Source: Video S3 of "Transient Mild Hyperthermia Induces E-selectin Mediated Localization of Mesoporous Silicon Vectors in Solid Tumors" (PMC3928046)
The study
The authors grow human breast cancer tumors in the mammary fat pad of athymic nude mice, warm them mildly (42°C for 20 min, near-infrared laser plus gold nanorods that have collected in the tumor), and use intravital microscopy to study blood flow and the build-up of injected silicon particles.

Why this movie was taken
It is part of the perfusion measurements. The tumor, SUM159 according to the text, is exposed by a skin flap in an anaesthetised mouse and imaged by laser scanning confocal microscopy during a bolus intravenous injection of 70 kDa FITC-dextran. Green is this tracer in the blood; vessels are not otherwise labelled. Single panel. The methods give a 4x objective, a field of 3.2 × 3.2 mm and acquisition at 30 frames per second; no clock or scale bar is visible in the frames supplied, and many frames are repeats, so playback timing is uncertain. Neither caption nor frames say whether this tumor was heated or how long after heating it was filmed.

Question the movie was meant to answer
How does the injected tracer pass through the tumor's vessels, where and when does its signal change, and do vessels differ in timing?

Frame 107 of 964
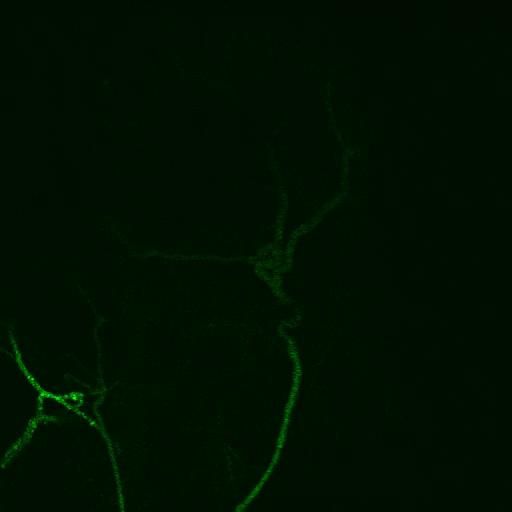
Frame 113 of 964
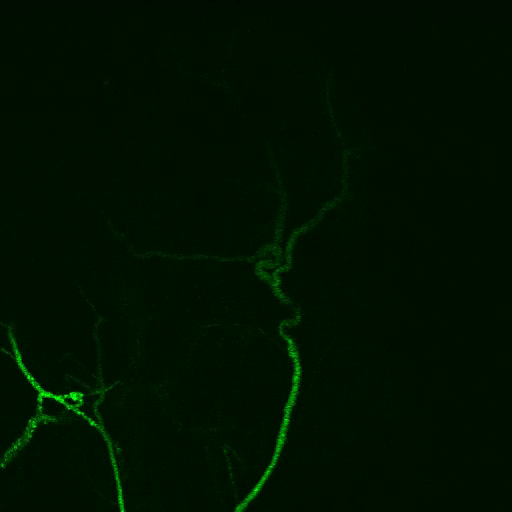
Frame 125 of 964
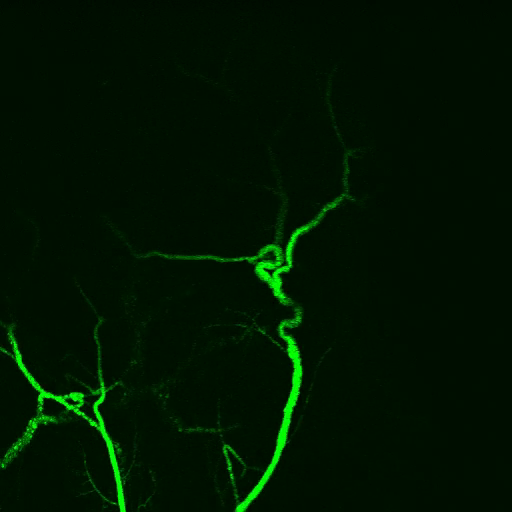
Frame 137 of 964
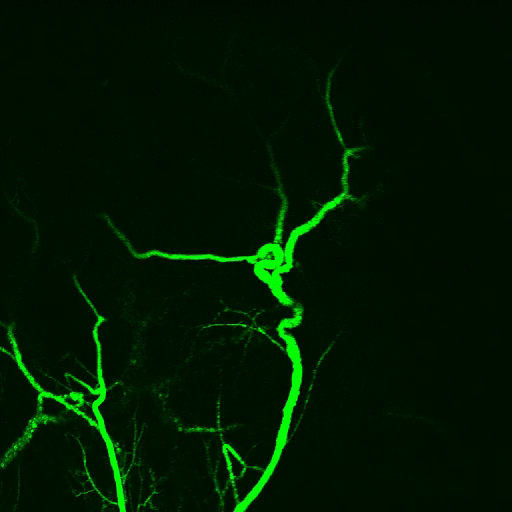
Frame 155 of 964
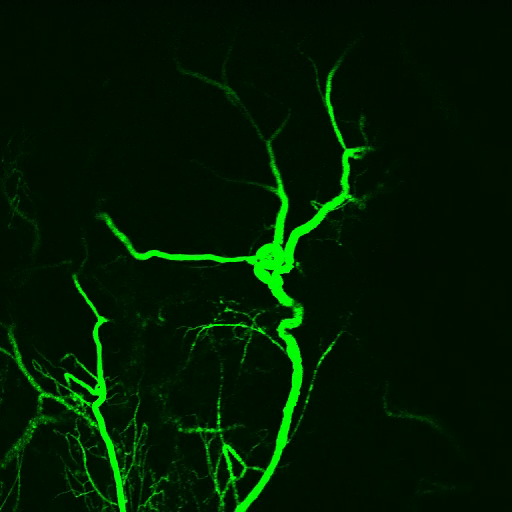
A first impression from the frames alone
The looped vessel largely misses the dilute leading front, then carries a concentrated pulse before either feeder and fades while the feeders stay bright. Seen: at frame 80 both feeders carry dilute tracer while the looped vessel is hardly visible. By frame 107 the looped vessel is the brightest vessel in the field, and its granular neighbour is dimmer. Both are bright at 125-137, clearly weaker at 155-158, and hard to pick out by about 210. Inference: a simple faster arterial branch should also have received the dilute front early, so its input seems to have a different history. Options are a separate arterial source, a vein draining fast-transit host tissue outside the field, or a brief reflux of the injected bolus into a connected vein that normal flow then washes out. The wide, granular form fits a vein better than an arteriole. No option is proven, and reflux is the most speculative.

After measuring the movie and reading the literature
One tumor-side vessel gets the tracer pulse first
In one movie of a mouse breast tumor, one vessel network receives the main pulse of injected tracer about a third of a second before the two large feeding arteries, but most of its apparent fading while the arteries stay bright arises because the arteries exceed the display range, and the paper plots curves of the same kind without discussing them.

First, what could not be settled. Vessel type and flow direction are untested: nothing marks arteries, granule tracking failed its control, and the dextran injection site is not in the passages read. The finding is one network in one movie; the two other movies opened show no dye arrival.

When a dye bolus reaches tumor vessels, each should show a peak, a dip and a second hump as blood recirculates. The first reader saw one left-hand network flash before both large feeders and fade while they stayed bright.

The lead is real here. All 9 network ROIs reach four times their dilute level at frames 101-103; all 5 feeder ROIs do so later, at 107-131. At 30 frames per second, inferred from the stated acquisition rate, the lead over the lower feeders is about a third of a second.

The contrast in fading is mostly a display effect. At frames 125-160, 70% and 95% of left- and right-feeder pixels are at or near the ceiling, against 5% in the network. A delayed, scaled, clipped copy of the network's curve fits 5 of 5 feeder ROIs with 0.3-5.4% unexplained, one at the limit of the delay search. It leaves 52% unexplained in one late vein and 8.8% in another, so the second control is weak. Unsaturated feeder pixels fall and rise again too.

The dilute front is not largely missed: it is visible from about frame 81, at perhaps 60-95% of its expected share.

Several measurements oppose a simple fixed delay. The pooled dilute front is 4-5 frames late in the network though the pulse is early; fits to separate windows give different delays and scales; feeder fronts are steeper than a scaled network front. Individual ROIs disagree about dilute timing, only 3 of 9 being late, and these signals are a few counts in a compressed movie.

Delays grow along the upper arm and diagonal, away from the node; within the granular arm they are unresolved.

My best reading, at about even odds, is a separate, probably arterial, supply by a shorter path. Backflow of injected dye into a vein remains possible, since the network is broad and continues into faint beaded vessels, but a recirculation hump is not expected from it.

The source paper plots this pattern: Fig. 4D has early pulsed curves beside a shelf-then-jump curve. The passages read do not discuss it, and I cannot show that it is the same recording. First-pass delays are standard (PMC8426228). What remains is a caution: clipped arterial curves make unsaturated neighbours look unusually brief.

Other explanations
1. Brief backflow of injected bolus into a connected vein (about 0.23). For: pulse before arteries, dilute front late when pooled, outward spread into broad beaded vessels. Against: a recirculation hump (network about 231) and near-normal dilute share are not expected of a one-off backflow. I did not run the clipped fit with the hump removed, so this is argued, not tested.
2. Vein draining fast-transit host tissue (about 0.12). For: wide granular look, dilute front equal or slightly late. Against: pulse precedes both visible feeders in all ROIs and runs away from the node along two arms.
3. Branch of the visible left feeder (about 0.05). Against: it fills before the feeder beside it; the diagonal reaches the feeder while the feeder is still dim, consistent with crossing.
4. Artefact (about 0.05 for the lead; clipping does account for most of the contrast in fading). The lead is measured below saturation. Near-repeat frames, every tenth, were removed; the dip near frame 617 is after the event.
5. Something else (about 0.05).

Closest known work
Nearest: PMC3928046, the source (passages and figures, not whole text). Same: early pulsed curves beside a later shelf-then-jump curve in Fig. 4D. Left as new: only the location of such a vessel in Video S3, its measured lead, and the clipping caution.
PMC8426228 (opened, passages): first-pass dextran movies in melanoma and pancreatic xenografts, delays measured from a main supplying artery. Same method; no vessel leading the chosen feeder in the passages read.
PMC4927593 (opened, passages): tracer perfusion with radiofrequency heating; no such vessel in the passages read.
PMC5363551, PMC3489843 (search openings only): blood supply time from a supplying artery.
PMC10897943 (search opening only): jugular reflux in a dialysis patient; clinical, different setting.

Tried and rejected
Granule-motion direction: gave the wrong sign for the left feeder, whose front runs upward. Unclipped shape comparison: 11-49% mismatch, but it ignored saturation; replaced by the clipped model. Separate dilute and pulse-window fits: unstable scales (5-10) and delays (13-24.5); reported as against a fixed delay. Early/late overlay: the early beaded streak lies beside, mostly not on, the late left vein, so it does not prove that a drainage vein filled early. Matching Fig. 4D to this exact recording: unproved. Searches for mouse venous reflux and two arterial supplies: no direct match in the openings returned. Not run: clipped fit with the recirculation hump removed, and clipped fit starting from other arterial curves to test specificity.

